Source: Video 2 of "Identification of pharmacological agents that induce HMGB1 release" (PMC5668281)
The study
The authors build a reporter line in human osteosarcoma U2OS cells using the RUSH (retention using selective hooks) system. Streptavidin carrying three nuclear localization sequences is the hook. HMGB1 fused to a streptavidin-binding peptide and GFP is the reporter, which the hook holds in the nucleus. Biotin competes with the reporter for streptavidin and so unlinks it from the hook.

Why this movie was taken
Videos 1 and 2 are cited together as real-time fluorescence recordings of reporter cells in tests of the anthracycline mitoxantrone with or without biotin. This one is most likely mitoxantrone plus biotin, but the caption does not give the treatment, so this is unsure. Green is HMGB1-SBP-GFP; the hook is not shown. Single panel, 64 frames, no printed clock or scale bar; frame interval, total duration and the time of drug addition are not stated in the text available.

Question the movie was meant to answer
Does the distribution of the HMGB1 reporter within the cells change over time under this treatment, and if so how and when?

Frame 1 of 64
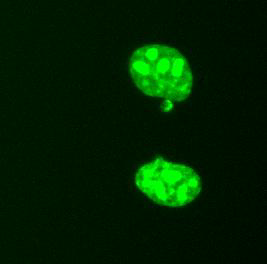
HMGB1 is a small DNA-bending chromatin protein that normally exchanges rapidly on and off DNA and is mostly nuclear. Stressed or dying cells can let it move into the cytoplasm and then outside, where it acts as a danger signal to immune cells. In these U2OS cells a second restraint is added: nuclear streptavidin grips the SBP tag on HMGB1-SBP-GFP, and biotin should break that grip. The experiment asks whether an unhooked reporter leaves the nucleus under treatment, probably mitoxantrone, which intercalates into DNA and poisons topoisomerase II.

At this point retention looks intact. Both cells hold the reporter inside sharply bounded nuclei, and their cytoplasm is too dim to outline the cell bodies. Within the upper nucleus the reporter concentrates in four compact bodies over a weaker nucleoplasm; the lower nucleus has larger, more irregular patches. Their size and number suggest nucleoli. Untethered HMGB1 is usually more evenly nucleoplasmic, so the hook's basic localization sequences may be drawing the complex to RNA-rich nucleoli, though no nucleolar marker confirms this. The upper nucleus also has a small reporter-positive body at its edge, either a micronucleus or a bleb, both common in chromosomally unstable U2OS cells. It precedes any change seen here, so it cannot be credited to the drug.

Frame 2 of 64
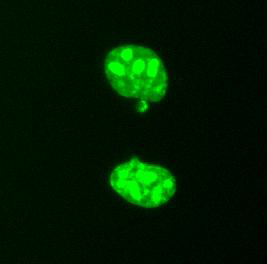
The reporter is still held in the nucleus, and neither cell shows release over this interval. HMGB1-SBP-GFP fills the same compact, probably nucleolar bodies in both nuclei, and no cytoplasmic signal has appeared around them. Both nuclei moved by the same amount without rotating or changing shape, so this is a stage shift rather than cell migration.

The upper nucleus looks a little dimmer, but the surrounding medium has dimmed too. Once that background is allowed for, each nucleus holds the same signal to within about 1% and its internal contrast is unchanged. There is therefore no sign yet of the reporter loosening from its bodies or from chromatin.

The small body beside the upper nucleus and the bump on the lower one both persist, which suggests stable nuclear irregularities rather than fresh blebbing. If biotin is already present, unhooking has not yet produced visible export. This would be unsurprising, because HMGB1 has its own nuclear localization signals and affinity for DNA, so freeing it from streptavidin need not expel it.

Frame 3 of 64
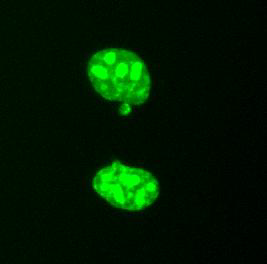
The reporter stays nuclear in both cells, so neither unhooking nor drug stress has produced visible export yet. HMGB1-SBP-GFP still fills the four compact, probably nucleolar bodies of the upper nucleus and the irregular patches of the lower one, while the cytoplasm stays dark. These bodies look close to detector saturation, so a modest loss of reporter from them could go unseen.

The fainter nucleoplasmic patches in the upper nucleus have shifted slightly in pattern but neither fade nor lose contrast. Small focus changes or ordinary chromatin movement would explain the shift without any release from the hook.

The small body beside the upper nucleus keeps its size and position relative to it, though its interior looks a little more evenly filled. It still holds reporter, which argues against a recent rupture of its envelope. Both nuclei again shift together, as expected from stage movement rather than migration.

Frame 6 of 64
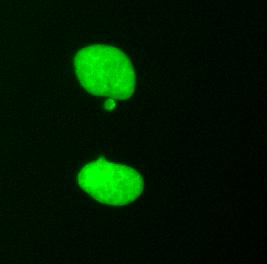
The reporter has come free inside the nucleus, which is the first clear response. In the upper cell the compact bodies dissolve between frames 4 and 5, and HMGB1-SBP-GFP fills the nucleoplasm almost evenly. The lower cell keeps its patches until frame 5 and loses them by frame 6, less evenly, since one side stays much brighter. Both nuclear outlines stay intact and the cytoplasm is still nearly dark, so this is redistribution without clear export.

Biotin displacing the SBP tag from streptavidin is the likeliest cause. Mitoxantrone can disturb nucleoli, but so abrupt and complete a dispersal fits unhooking better. The lower cell's lag may mean it has more hook for biotin to fill or takes biotin up more slowly.

The bodies leave at most faint dim spots in the upper nucleus and none in the lower, so the nucleolar reading is open: tetravalent streptavidin may instead have cross-linked the reporter into assemblies. The small body beside the upper nucleus looks more even from frame 4, slightly ahead of its neighbour, but remains separate and dimmer than the nucleus.

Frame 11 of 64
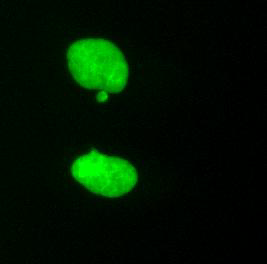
The freed reporter largely stays in the nucleus, but a little now seems to reach the cytoplasm. After the abrupt dispersal, HMGB1-SBP-GFP keeps filling both nuclei, and the compact assemblies do not re-form. The reporter's own affinity for DNA and its localization signals probably hold it there; in other cells, acetylation of those signals shifts HMGB1 toward the cytoplasm (PMC8894452).

From about frame 8 a very faint haze appears on one side of each nucleus. It grows while the surrounding medium dims: measured against background beside it, it roughly doubles in the upper cell from frame 6 to 11 and rises from almost nothing in the lower. That favours cytoplasmic reporter over stray light, though the amount is tiny. The upper nucleus loses about 6% of its signal, which slow leakage, bleaching or focus could each explain.

In the lower nucleus the bright side recedes slightly and a fine mottling shows beside it, probably because that side is thicker or still holds clumped reporter. Nuclear outlines, the small body and the bump all persist, with no sign of rupture or condensation.

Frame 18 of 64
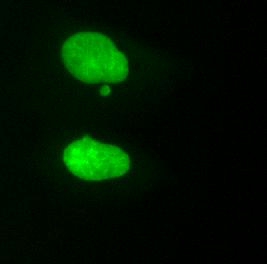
A small share of the reporter is now leaking into the cytoplasm, while most stays in the nucleus. A haze tapering like a cell body strengthens steadily beside the upper nucleus to frame 17, with a weaker one in the lower cell, although the medium around them keeps dimming. At frame 18 the haze rises by about half again in the upper cell as its nucleus loses roughly 8% of its signal. Brighter cytoplasm together with a dimmer nucleus points to reporter crossing the envelope rather than bleaching. Unhooked HMGB1 may simply be exchanging between the two compartments, so this need not be a drug effect.

HMGB1 also keeps spreading out in the lower nucleus, whose bright zone shrinks and breaks into mottling. Faint round dim areas are visible in both nuclei by frames 16 and 17, and may be nucleoli that exclude free HMGB1.

Between frames 17 and 18 the upper nucleus becomes notched, the lower one flattens, the two draw closer and the background steps up. So sudden and general a change suggests a recording gap, which would have given time for leakage and nuclear remodelling. The small body now stands clear of the nucleus, favouring a micronucleus over a bleb.

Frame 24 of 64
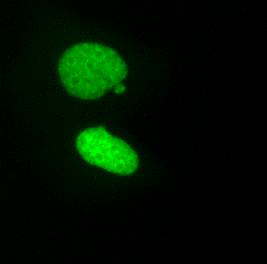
HMGB1-SBP-GFP stays mostly nuclear while the internal order of both nuclei becomes visible. Round reporter-poor holes with brighter rims sharpen steadily from about frame 19, until the upper nucleus shows about four and the lower at least two. They are most likely nucleoli excluding free HMGB1, each ringed by dense chromatin that binds it. DNA intercalators related to mitoxantrone, such as doxorubicin, inhibit ribosomal RNA synthesis (PMC4770724), and nucleoli deprived of it tend to shrink and round up, so this may be nucleolar stress. Clearing of residual hooked reporter, or better focus, could also reveal them.

The upper nucleus loses its notch, rounds and turns by roughly 30 degrees, its internal pattern turning with its outline. The micronucleus moves about 40 degrees around it in the same direction, so it is mostly carried by the rotating nucleus, and it keeps its reporter as the two nearly touch. The lower nucleus tilts the opposite way and narrows. Such opposed turning means real nuclear movement rather than stage drift.

The cytoplasmic haze roughly halves in the upper cell and nearly disappears in the lower. The leak is therefore not building into sustained export; retracting cytoplasm, return to the nucleus, bleaching or a falling black level could each dim it.

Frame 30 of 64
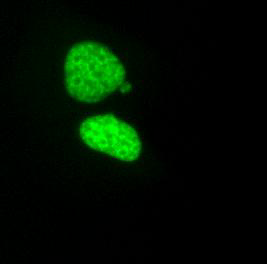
HMGB1-SBP-GFP remains mostly nuclear, but it now traces a coarser network. Between frames 24 and 30, brighter strands separate more clearly from dim gaps, and several rimmed holes persist in both nuclei. Free HMGB1 probably follows DNA, so this suggests chromatin gathering into denser strands. Mitoxantrone compacts and aggregates isolated chromatin (PMC2660295), but sharper focus could add to the contrast. The clumping is far short of apoptotic condensation, and neither nucleus fragments.

The upper nucleus changes shape and brightens gradually. It narrows by only about 3% while its summed signal rises about 7%, so compaction alone does not explain the brightening. Reporter returning from the cytoplasm, new synthesis or better focus could. The cytoplasmic haze keeps fading, which fits some return, although the background has fallen to the detector floor and hides weak signal.

The lower nucleus moves toward the upper one, which stays nearly in place, so this is not a stage shift; cell migration or retraction may be responsible. The micronucleus remains beside its nucleus but looks less evenly filled, perhaps from a little reporter loss or a focus change.

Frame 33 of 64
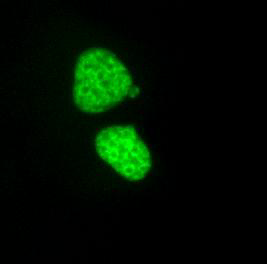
HMGB1-SBP-GFP is still nuclear, and what changes here is mainly the shape of the nuclei. The lower nucleus turns steadily so that its long axis points more away from its neighbour. Its outer flank dents around frames 31 and 32, then partly fills out by frame 33. The upper nucleus becomes more triangular, with one flattened side. Cytoskeletal forces in moving or retracting cells probably deform them. Both nuclei shift the same way, so some stage drift is possible, but the lower one travels farther and the gap no longer closes, so the approach I described at frame 30 has not continued.

The chromatin network and rimmed, probably nucleolar holes persist. At frame 33 the lower nucleus looks broader and less saturated, exposing more holes; flattening or focus could explain this without reporter loss, especially as the cytoplasmic haze does not grow.

The micronucleus touches its nucleus and keeps reporter mostly around its rim, with a dimmer centre, so gross rupture remains unlikely.

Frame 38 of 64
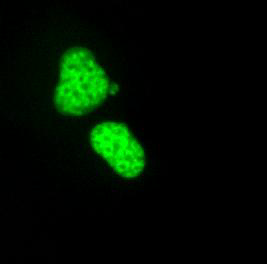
HMGB1-SBP-GFP stays mostly nuclear while the upper nucleus is squeezed and displaced. Its roughly triangular outline keeps one broad end, the other end narrows, and from about frame 37 a shallow waist forms in its flank. From frame 35 it moves steadily sideways past its neighbour, with the largest step at frame 38, and the gap between them hardly changes. The lower nucleus mostly wavers in place, so stage drift cannot explain all of this; migration or retraction of the upper cell, transmitted through its cytoskeleton, probably does.

Both nuclei look brighter by frame 38, and their summed signal rises by about 6% in the upper and 4% in the lower. The upper one narrows a little too, but a thicker nucleus holding the same reporter would not raise the sum. New reporter, return from the cytoplasm, focus or exposure could. The chromatin network and reporter-poor holes persist without progressing to apoptotic condensation or fragmentation.

The micronucleus travels with the upper nucleus and keeps its patchy, rim-weighted reporter. The cytoplasmic haze remains marginal, so the earlier slight leak has not grown into bulk export.

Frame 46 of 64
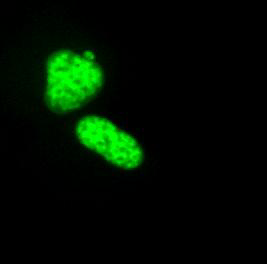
HMGB1-SBP-GFP remains mostly nuclear, while the clearest change is the micronucleus travelling around the upper nucleus. It moves steadily from the flank toward the far end, away from the neighbouring cell, and keeps its rim-weighted reporter throughout. It swings about 65 degrees around the nucleus, whereas the holes inside that nucleus turn by only about 20. Rotation of the nucleus, which motors pulling on the envelope can drive in other cells, therefore explains only part; most of the movement is probably the micronucleus sliding through the cytoplasm.

The lower nucleus tilts back and forth, ending longer and slightly waisted. Its continuous chromatin network argues against division, and cytoskeletal squeezing is more likely. The upper nucleus loses its own waist and straightens along that side. The gap between the nuclei widens by frame 40 and has closed to less than half of that by frame 46, so the two cells shift against each other without a lasting separation.

The network and reporter-poor holes persist. The upper nucleus gains about 8% in summed signal at constant area, which points to focus or added reporter rather than compaction. With no stronger cytoplasmic haze, the freed reporter still shows no bulk export.

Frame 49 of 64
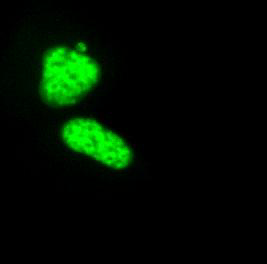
HMGB1-SBP-GFP remains mostly nuclear in both cells, with no strengthening of the cytoplasmic haze, while the two nuclei separate. The lower nucleus moves steadily sideways and tilts slightly, and the upper one moves less and in a different direction. The gap between them opens mainly over the last two frames. Stage drift cannot explain such unequal displacement, so migration or cytoskeletal pulling is likely.

Individual reporter-poor holes can now be followed from frame to frame in both nuclei, including an elongated cleft at the lower nucleus's waist. The chromatin network is therefore probably travelling as a mechanically connected whole, even if HMGB1 molecules exchange rapidly within it. The cleft could be a nucleolus or an envelope fold.

The micronucleus moves outward relative to the upper nucleus, most clearly at frame 49. The holes inside that nucleus show little rotation, so sliding again fits better than being carried round. It still holds reporter, giving no sign of gross rupture.

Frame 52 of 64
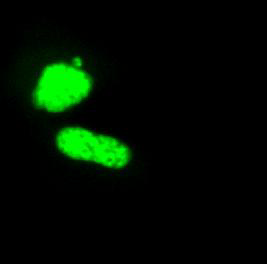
The upper nucleus abruptly contracts while keeping its HMGB1-SBP-GFP. Through frame 51 it changes slowly, one corner drawing out into a thin, dim margin. By frame 52 it is clearly smaller and so bright that nearly all its network and holes are lost. Concentrating the same reporter into a smaller or thicker nucleus explains both changes, and the cell is probably retracting or rounding up. Early pyknosis, or chromatin condensing before mitosis, is possible, but saturation hides the chromatin that could distinguish them.

The lower nucleus also brightens, so focus or exposure may contribute, but it keeps its holes and much of its size, so the contraction is mainly in the upper cell. It also tilts and its waist deepens, with the cleft still visible there.

The micronucleus keeps its reporter and sits closer to the contracted nucleus, reversing its outward slide. Haze around the upper nucleus is slightly stronger, but could be spread light from the brighter nucleus or a thicker cell, so any new export remains unproven.

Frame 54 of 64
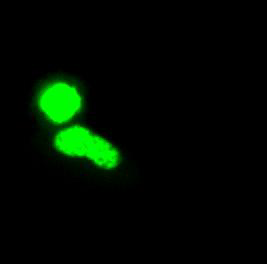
The upper cell is rounding up: its nucleus shrinks from a triangle at frame 53 to a compact, nearly circular mass at frame 54, packed with HMGB1-SBP-GFP. At frame 53 faint cytoplasmic arms taper away from this nucleus. By frame 54 they are gone and a close halo surrounds it, as if the cell had pulled in its extensions and piled up its cytoplasm. The arms show cell shape, so they probably carry a little reporter, but rounding would make that visible without new export, and glare adds to the halo.

Dying cells and cells entering mitosis both round up. After prolonged probable mitoxantrone exposure, early death is plausible, but saturation hides the chromatin and no fragments are visible.

The micronucleus is no longer separate from frame 53, probably pressed against or overlapped by the nucleus. The lower nucleus shortens, its waist deepens and its holes fade, suggesting that it too is being squeezed or compacted. The rounded nucleus jumps toward it, closing their gap.

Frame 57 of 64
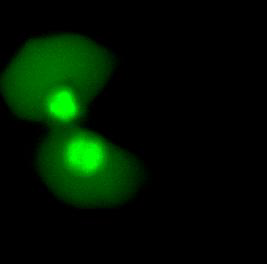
Both cells are now dying, and HMGB1-SBP-GFP floods out of their nuclei into the cytoplasm, the first bulk release in this movie. The upper cell goes first. At frame 55 it is still a packed, rounded mass with faint round bodies nearby, probably death blebs. By frame 56 its cytoplasm balloons and fills with reporter as the nucleus loses intensity. The lower nucleus compacts and loses its waist at frame 56, when a faint cell-shaped halo around it already brightens, and its flood into a swollen cytoplasm follows at frame 57.

The speed suggests a failed nuclear barrier rather than the slow leak seen earlier or regulated export. Smooth ballooning fits necrotic swelling, perhaps after apoptosis, and rules against the mitosis I allowed at frame 54. Both nuclei shrink to small bright remnants, suggesting condensed chromatin still holding some HMGB1.

The bounded cytoplasm shows that much reporter remains inside. The upper cytoplasm dims by about a quarter as it enlarges by frame 57, through dilution, escape across a leaky plasma membrane, or both. Unhooking at frame 6 long preceded this, so biotin probably permitted release but death drove it.

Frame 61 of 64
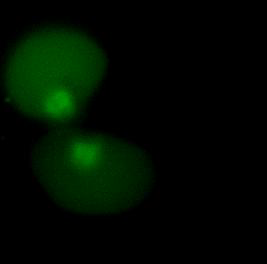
The dying cells are now losing HMGB1-SBP-GFP altogether, probably to the medium. In both, nuclear remnant and cytoplasm dim frame after frame, although neither balloon enlarges appreciably after frame 58. Dilution therefore no longer explains the loss, and escape through a leaky plasma membrane becomes the better reading of the two I offered at frame 57. Bleaching is unlikely, since the nuclei stayed bright through most of the movie; acidification quenching GFP could contribute. Reporter reaching the medium would be too dilute to see.

The balloons keep smooth outlines and fade gradually, so the membrane is probably permeable rather than burst. The upper remnant falls out of saturation by frame 58, the lower one about a frame later, but the lower cell now empties faster: from frame 58 to 61 its cytoplasm loses about 43% of its signal, the upper one about 29%. Its membrane may be the leakier. Each remnant fades with little further shrinkage and stays brighter than its cytoplasm, as if chromatin were still holding some HMGB1 while the rest drains away.

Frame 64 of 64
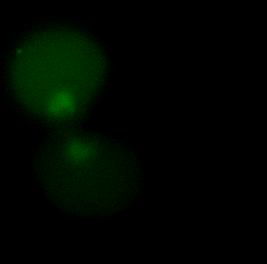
Both dying cells keep draining HMGB1-SBP-GFP, and the lower cell, although it released its reporter second, is now clearly the emptier: by frame 64 its cytoplasm is barely visible, while the upper one still fills its balloon. Since frame 58 the lower has lost about 20% per frame and the upper about 13%. Leakage therefore does not follow the order of death, and the lower cell's membrane is probably more permeable. Such unequal loss under the same illumination also argues against bleaching alone.

The nuclear remnants fade along with their cytoplasm but stay brighter, so the HMGB1 on chromatin is probably bound reversibly and lost as the free pool empties. In other work, cells dying by trauma release HMGB1, whereas apoptotic nuclei immobilize it on chromatin (PMC2713420); this draining fits necrosis, possibly secondary. Neither balloon visibly bursts, though the lower one draws in slightly.

Across the movie, the reporter spread within the nucleus early, probably through biotin, leaked slightly into the cytoplasm soon after, and left in bulk only at death. Without a labelled control, mitoxantrone's role stays unproven.

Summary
HMGB1 is a DNA-binding protein that escapes as a danger signal when cells die. Here a nuclear streptavidin hook grips HMGB1-SBP-GFP until biotin competes it off. At frames 1 to 4 both U2OS nuclei hold the reporter in compact bodies, possibly nucleoli or cross-linked assemblies. These disperse by frame 5 in the upper cell and mostly by frame 6 in the lower, probably because biotin unhooks the reporter. The freed HMGB1 stays mostly nuclear, presumably through DNA binding and its own localization signals, but a small amount reaches the cytoplasm from about frame 8, peaks at frame 18 and then fades. From about frame 19 the nuclear reporter traces a coarsening chromatin network with rimmed, probably nucleolar holes, while the nuclei move, turn and deform. The upper nucleus contracts by frame 52 and its cell rounds up by frame 54. Reporter floods the swelling cytoplasm at frame 56 in the upper cell and frame 57 in the lower. Both cells then fade to frame 64, leaving dim nuclear remnants, probably because reporter leaks through permeable plasma membranes.

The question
Yes, the reporter's distribution changes, in two large steps with a small leak between. It spreads within the nucleus at frames 4 to 6, a little enters the cytoplasm between about frames 8 and 18, and the bulk moves into the cytoplasm at frames 56 and 57. Loss from the whole cell follows to frame 64. Frames 1, 11, 18, 52 and 64 bracket these steps. When is known only in frames, because frame interval and drug addition are not given, and a probable recording gap lies between frames 17 and 18. The fading of the leak after frame 18 is less sure than its rise, because the background falls to the detector floor.

The study's other recordings help, although their treatments are not labelled here. In Video 1 the reporter does not disperse and stays inside shrinking, condensing nuclei to the end. Video 3 shows no dispersal and a dark cytoplasm until its cells divide. In Video 4 the clumps disperse, a faint cytoplasmic haze follows and the cells divide rather than die. Dispersal and leak thus go together and do not need death, which fits biotin, while bulk release here comes with death. Biotin for the first step and drug-induced death for the second remain inferences, since neither hook nor membrane integrity is marked.

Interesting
First, the two cells flood their cytoplasm one frame apart, after some fifty frames in which the freed reporter stayed mostly nuclear. They may be sister cells with matched damage, one may have harmed the other, or light or medium may have stressed both. The timing is clear, the cause is not. Death times across many sister, neighbour and distant pairs, with untreated illuminated controls, would separate these.

Second, the lower cell floods later yet empties faster, about 20% per frame against 13% in the upper from frame 58. Its membrane may be leakier, or its GFP quenched by acidification. I am fairly sure of the difference, less of its cause. A membrane-impermeant DNA dye, a pH-insensitive tag and HMGB1 measurement in the medium would test it.

Third, rimmed holes and a coarser network appear long before death, perhaps nucleolar stress and chromatin compaction. The internal contrast about doubles between frames 18 and 34 and then levels off, whereas the nuclei in Video 4 stay fairly smooth after dispersal. Confidence is moderate, since focus contributes. Fibrillarin and histone markers, ribosomal RNA synthesis assays and a labelled biotin-only control would help.

